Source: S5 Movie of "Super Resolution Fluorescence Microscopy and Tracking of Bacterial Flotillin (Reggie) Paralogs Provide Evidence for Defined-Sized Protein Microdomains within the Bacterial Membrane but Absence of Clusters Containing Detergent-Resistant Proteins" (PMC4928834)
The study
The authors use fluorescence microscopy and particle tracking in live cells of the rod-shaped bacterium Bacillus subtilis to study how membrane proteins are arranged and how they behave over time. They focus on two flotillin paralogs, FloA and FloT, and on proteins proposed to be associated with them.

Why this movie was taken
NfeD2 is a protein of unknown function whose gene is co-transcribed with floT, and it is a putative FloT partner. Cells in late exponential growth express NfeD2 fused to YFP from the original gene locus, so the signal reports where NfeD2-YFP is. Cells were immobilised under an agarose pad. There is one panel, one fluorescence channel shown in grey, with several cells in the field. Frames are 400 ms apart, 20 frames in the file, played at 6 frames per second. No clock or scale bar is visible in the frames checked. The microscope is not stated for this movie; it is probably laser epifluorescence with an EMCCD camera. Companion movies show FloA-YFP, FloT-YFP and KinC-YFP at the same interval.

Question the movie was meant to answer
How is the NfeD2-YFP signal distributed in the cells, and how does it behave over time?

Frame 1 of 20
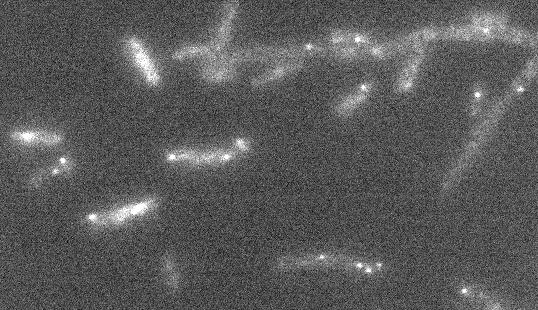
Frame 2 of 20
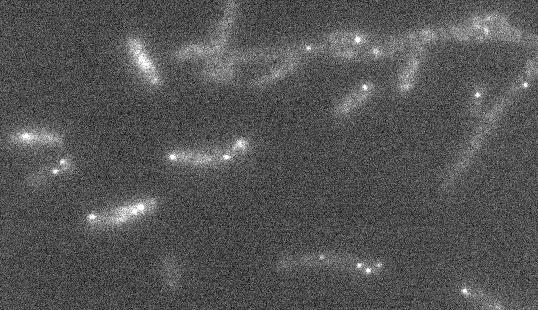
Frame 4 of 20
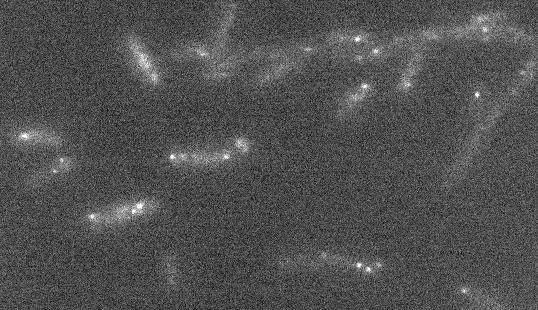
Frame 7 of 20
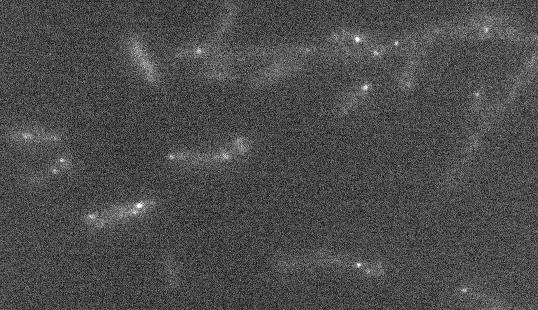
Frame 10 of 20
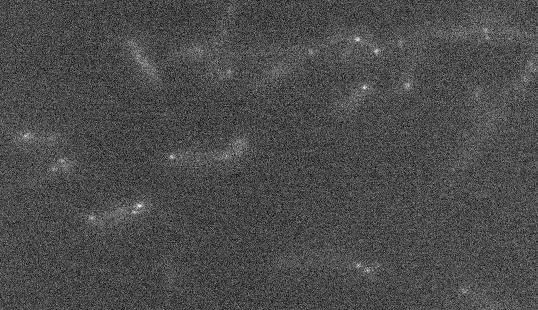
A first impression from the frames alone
The lasting NfeD2-YFP assemblies stay at fixed sites for the whole movie instead of wandering in the membrane. The curved rod's end focus, the small rod's focus and the close pairs are at nearly the same sites in frame 20 as in frame 1, although their brightness changes many times. A cluster diffusing freely in a fluid membrane would be expected to explore a good part of a small rod in this time. The persistence measured for the notes (about 80% of clear foci still at the same site after 2.4 s) is close to FloT (about 78%) and far from FloA and KinC (31-36%). Inference: NfeD2 sits in slow or retained assemblies, which would suit a FloT-like dynamic class. A tether to the wall or division machinery, large cluster size, or survivor bias from bleaching could give the same picture.

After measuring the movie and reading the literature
NfeD2 spots move as little as FloT's
In one movie of living Bacillus cells, 15 of 19 followed spots of the membrane protein NfeD2 moved less than two pixels in 2.4 seconds, about as little as its partner FloT, which is what the authors already say about this movie.

NfeD2 is made from the same operon as the flotillin FloT, and the movie asks whether its membrane spots behave like FloT's. The first reader said the lasting spots sit at fixed sites.

Taken literally, that fails for most of the named spots: 4 of 6 move. The small rod's focus wanders about 3 pixels, left B shifts about 3 pixels and partly returns, and both spots of the bright pair shift, also when the pair is fitted jointly. The curved rod's end focus and left A are fixed to about half a pixel. Comparing first and last frames hid the motion.

As a population, NfeD2 is slow. Of 19 foci chosen from the first two frames and followed, 15 moved under 2 pixels in 2.4 s. The displacement slope overlaps FloT and is about seven times below FloA and KinC. Selection-free image correlation ranks the proteins alike, and so does persistence within one brightness window: 86/112 NfeD2, 159/220 FloT, 150/804 FloA, 12/180 KinC. Among dim foci the contrast is weaker, and KinC lost 25 of 44 foci early.

No tether is needed. With the paper's FloT constant (0.0018 um2/s), free diffusion covers roughly 0.23 um in 7.6 s (inference), so slow movers look nearly fixed. Nor are most spots truly immobile: 11 of 17 longer tracks exceed the largest displacement of simulated immobile spots. One slow constant matches the median but not the spread, so mobility seems varied. Anchoring to wall or septum is untested, since there is no marker.

The simplest account is that NfeD2 rides in FloT assemblies. The paper reports over 96% co-localisation and loss of NfeD2 foci without FloT. In S10, 229 of 244 red foci have a green partner, against 12 of 357 in the FloA/FloT movie. But their single steps correlate only weakly (r 0.10 and 0.30), so I could not confirm joint movement step by step. The cause remains inferred.

None of this is new. The paper says of this very movie that NfeD2-YFP showed 'similarly slower movement like FloT' while KinC moved much faster, and describes static and motile FloT foci. Figs 1, 5, 6, 7 and S5 plot no NfeD2 mobility, so only the number and the spread go beyond it. The 2012 paper behind this could not be opened.

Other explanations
Tether to wall or division machinery (about 10% as main cause). For: 12 of 17 tracks have lag-6 MSD at most 1.4 px2. Against: 11 of 17 exceed the immobile simulation's maximum of 0.78 px2; a 12-of-17-immobile mixture gives median 0.35 against 0.99 seen. Untested: no wall, septum or MreB marker.

One slow, freely diffusing population (about 15%). For: simulated D of 0.03 px2/frame gives median 1.01, matching 0.99. Against: its spread (CV 0.31-0.62) is narrower than seen (0.93).

Survivor bias (below 5% as full cause). Forward selection lost 2/21. Persistence itself is brightness-dependent: immobile simulated spots score only 55/189.

Drift or fixed dirt (below 3%): drift corrected; foci lie on cells and bleach.

Focus swapping in pairs: joint two-spot fits keep both members in 20/20 frames and the motion remains, so swapping between the two fitted spots is unlikely; appearance of a third focus is not excluded (about 25%).

Small-rod cell movement: body centre with focus masked went from x 354.9, y 98.4 to x 358.6, y 95.7, opposite to the focus's late shift to smaller x and larger y. It therefore does not explain the focus motion, though the dim body fit is weak.

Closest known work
Nearest opened: PMC4928834 (source), which states the same result for this same movie. What is left as new is only a number for NfeD2 mobility and its wide spread.
PMC3415494 (Dempwolff 2012, its ref 23): could not be opened, so the split may already be there; known only through the source's summary.
PMC3551649 (opened by keyword): dynamic FloT assemblies by TIRF; nothing on NfeD2 motion.
PMC8581546 (opened by keyword): static and mobile foci of YdjI (an SPFH protein) and PspA; same kind of mixed behaviour, different proteins.
PMC7360373, PMC4409396 (opened by keyword), PMC4312047 (no match for NfeD or YuaF): no NfeD2 mobility in passages read.

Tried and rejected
Two-class (immobile plus mobile) reading: rejected on the median. FloA degraded to low signal: 0-5 tracks, unusable as a matched control. Raw six-frame persistence as a mobility measure: brightness-dependent; usable only within one SNR window. Image-correlation peak width: contaminated by cell shape. S10 red-green correlation: 0.72 same frame, 0.55 at lag 12, so shared sites, no proof of co-migration; step correlation weak. Small-rod centroid uninformative, replaced by a masked body fit. Correction to my first report: FloT lag-6 correlation is 0.83, not 0.86.

